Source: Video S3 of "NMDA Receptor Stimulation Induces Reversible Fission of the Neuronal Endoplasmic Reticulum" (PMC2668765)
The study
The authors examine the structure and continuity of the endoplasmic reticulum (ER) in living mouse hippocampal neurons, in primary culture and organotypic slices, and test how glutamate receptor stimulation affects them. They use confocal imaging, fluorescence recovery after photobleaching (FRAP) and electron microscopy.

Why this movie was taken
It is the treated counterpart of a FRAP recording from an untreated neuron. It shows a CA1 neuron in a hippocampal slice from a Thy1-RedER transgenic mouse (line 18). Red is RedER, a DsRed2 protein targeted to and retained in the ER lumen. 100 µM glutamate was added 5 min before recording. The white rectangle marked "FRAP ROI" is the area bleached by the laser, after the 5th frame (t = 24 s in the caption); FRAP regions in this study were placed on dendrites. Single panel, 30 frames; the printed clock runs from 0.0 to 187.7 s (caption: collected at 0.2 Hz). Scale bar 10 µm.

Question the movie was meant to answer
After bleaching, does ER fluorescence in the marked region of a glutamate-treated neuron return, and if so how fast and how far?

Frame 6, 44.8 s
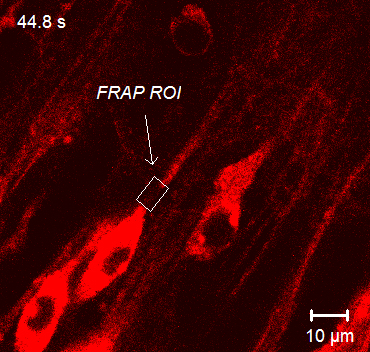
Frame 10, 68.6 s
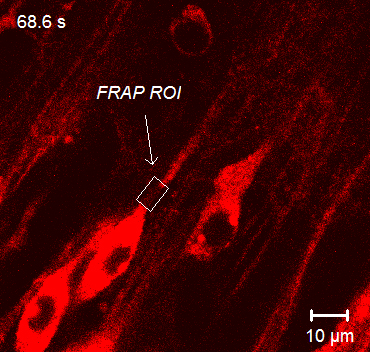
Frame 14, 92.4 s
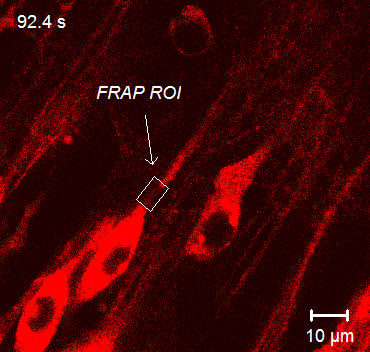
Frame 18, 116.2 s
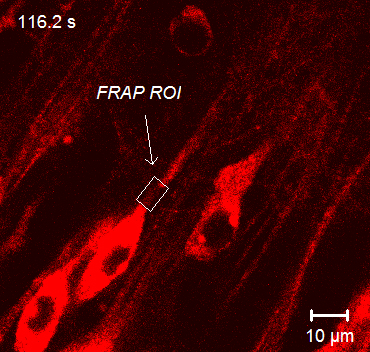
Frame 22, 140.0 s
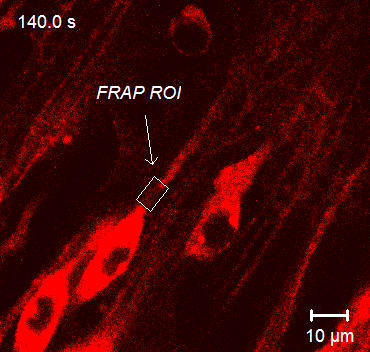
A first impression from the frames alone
The shallow dimming beside the distal border could tell fine fission from a longer open compartment. Seen: in the first post-bleach frame the distal dendrite is dimmer by roughly a fifth next to the border, fading over about 6 µm. By eye the segment nearest the border looks somewhat brighter in several later frames, but this was not measured. Inference: if the ER is in pieces of about a micrometre, a gradient over 6 µm cannot relax by diffusion and should persist. If it relaxes, that side is connected over several micrometres, and the block lies mainly at or inside the bleached stretch. The two outcomes give different pictures of how finely the ER is divided.

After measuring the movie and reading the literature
Dim rim beside bleached dendrite is probably optical
In one glutamate-treated neuron, the dimming beyond the laser-bleached stretch shrinks to about one micrometre once sideways movement and lost background haze are removed, and weakly labelled tissue beside the bleached box dims too, so the dimming cannot tell how finely the endoplasmic reticulum is broken up.

What cannot be tested comes first. There is one treated FRAP movie, no fixed-tissue control and no untreated movie with the same bleach, so the cause of the dimming is inferred.

The question was whether the dim stretch beyond the bleached box shows how finely glutamate divides the dendritic ER: a lasting gradient for small closed pieces, a relaxing one for an open compartment. The dimming is visible in a fixed strip, about 0.8 at the border and normal by 5-6 µm. But the dendrite shifts sideways by 0.6 pixel in the same step and later broadens. Following it with a wide strip and removing local haze leaves 0.82±0.05 in the first micrometre, then 1.01±0.05 and 0.98±0.03. Without haze removal the 3-6 µm value is 0.93±0.024, so a small loss there remains possible.

Even the one-micrometre rim is modest evidence. None of 19 other one-micrometre bins along this dendrite was as low in frames 6-8, but one, 14 µm away, was lower over all later frames. None of 565 unbleached patches matched it.

The rim does not clearly relax (+0.061±0.032 or -0.034±0.045 over 143 s by strip width), while the box interior rises by +0.147±0.013. This would suit fine fission. Yet weakly labelled tissue on both long sides of the box falls to 0.60 within 1.5 µm and 0.72 at 1.5-3 µm and recovers no more. That tissue is not in this dendrite's lumen, so a lasting halo does not need fission. The halo's absolute size accounts for most of the distal tail, but only about half of the first-micrometre loss, and a fitted blurred edge predicts 0.92 where 0.81 is seen. Stray bleaching of the dendrite itself would fill the difference; that is inference.

The untreated movie shows no clear immediate rim (0 of 1), but its bleach gap was 9.8 s against 21.0 s here, so the pair is not matched. A cable simulation leaves about 60% of the dip at 120 s if diffusion is 0.1 µm²/s: fast exchange is disfavoured, slow exchange is not, and piece size is not measured.

The figures opened plot only box averages for FRAP and show separate vesicles by EM. FRAP modelling already states that bleach smearing and diffusion are mathematically equivalent. The finding is best kept as a caution about optics and movement, at about 65%.

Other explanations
A. A real bleached gradient held in small closed ER pieces (reader's first branch), about 15%. For: the first-µm deficit exceeds both fitted edge and side haze, shows no clear relaxation, and the edge stays sharp. Against: no gradient remains beyond 1.4 µm after background removal; an equally low bin occurs far from the box. Even if true, it needs stray bleaching to make it, and gives no piece size.
B. Open distal compartment that relaxes, blocked at the box (second branch), about 5%. For: wide-strip trend +0.061±0.032. Against: not significant and opposite in sign in the narrow strip. A closed-end cable model leaves 58-63% of the dip at 120 s for D = 0.1 µm²/s and 37-43% for 0.3, so slow exchange is not excluded.
C. Bleached protein leaking out through connected ER during the long bleach, about 5%. Against: the edge does not widen, and S2, which refills, has no immediate rim.
D. Chance plus structural change or focus in this one bin, about 10%. For: the 14.4 µm bin is as low over all later frames. Against: no other bin of 19 matches 0.809 in frames 6-8.

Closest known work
PMC2668765 (opened) is nearest in biology: same movie; loss of luminal continuity from box recovery and EM. It does not measure outside the box. PMC6451077 (passages opened) is nearest for the cause: finite bleach resolution and diffusion during bleaching both smear the bleached region, and the two are mathematically equivalent; not ER or neurons. PMC4479983 (passages opened) takes the first post-bleach image as the starting profile. Abstract only: PMC3415426 (bleaching during capture), PMC6876568 (reticulon-driven ER fission). Left as new: only the measurement of this movie's halo, a technical note. Four of my five searches were on ER and one on FRAP method; none returned a paper measuring the gradient beside a box in fragmented neuronal ER.

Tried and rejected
Bright-pixel field reference (0.93 step): regression to the mean; patch null median 0.999. Fixed narrow strip: biased by sideways shift and later broadening. Late 6-9% fall as dilution into the box: absent in wide strips. Axial slip along the dendrite: measured as -0.05 µm; a 0.2-0.6 µm slip changes the rim by at most about 3% downward. Gaussian edge blur as the whole cause: rejected. Unmasked profile: white line adds 255. Repeated frames: none seen. First run of the side-halo test stopped on a coding error; rerun in a check.

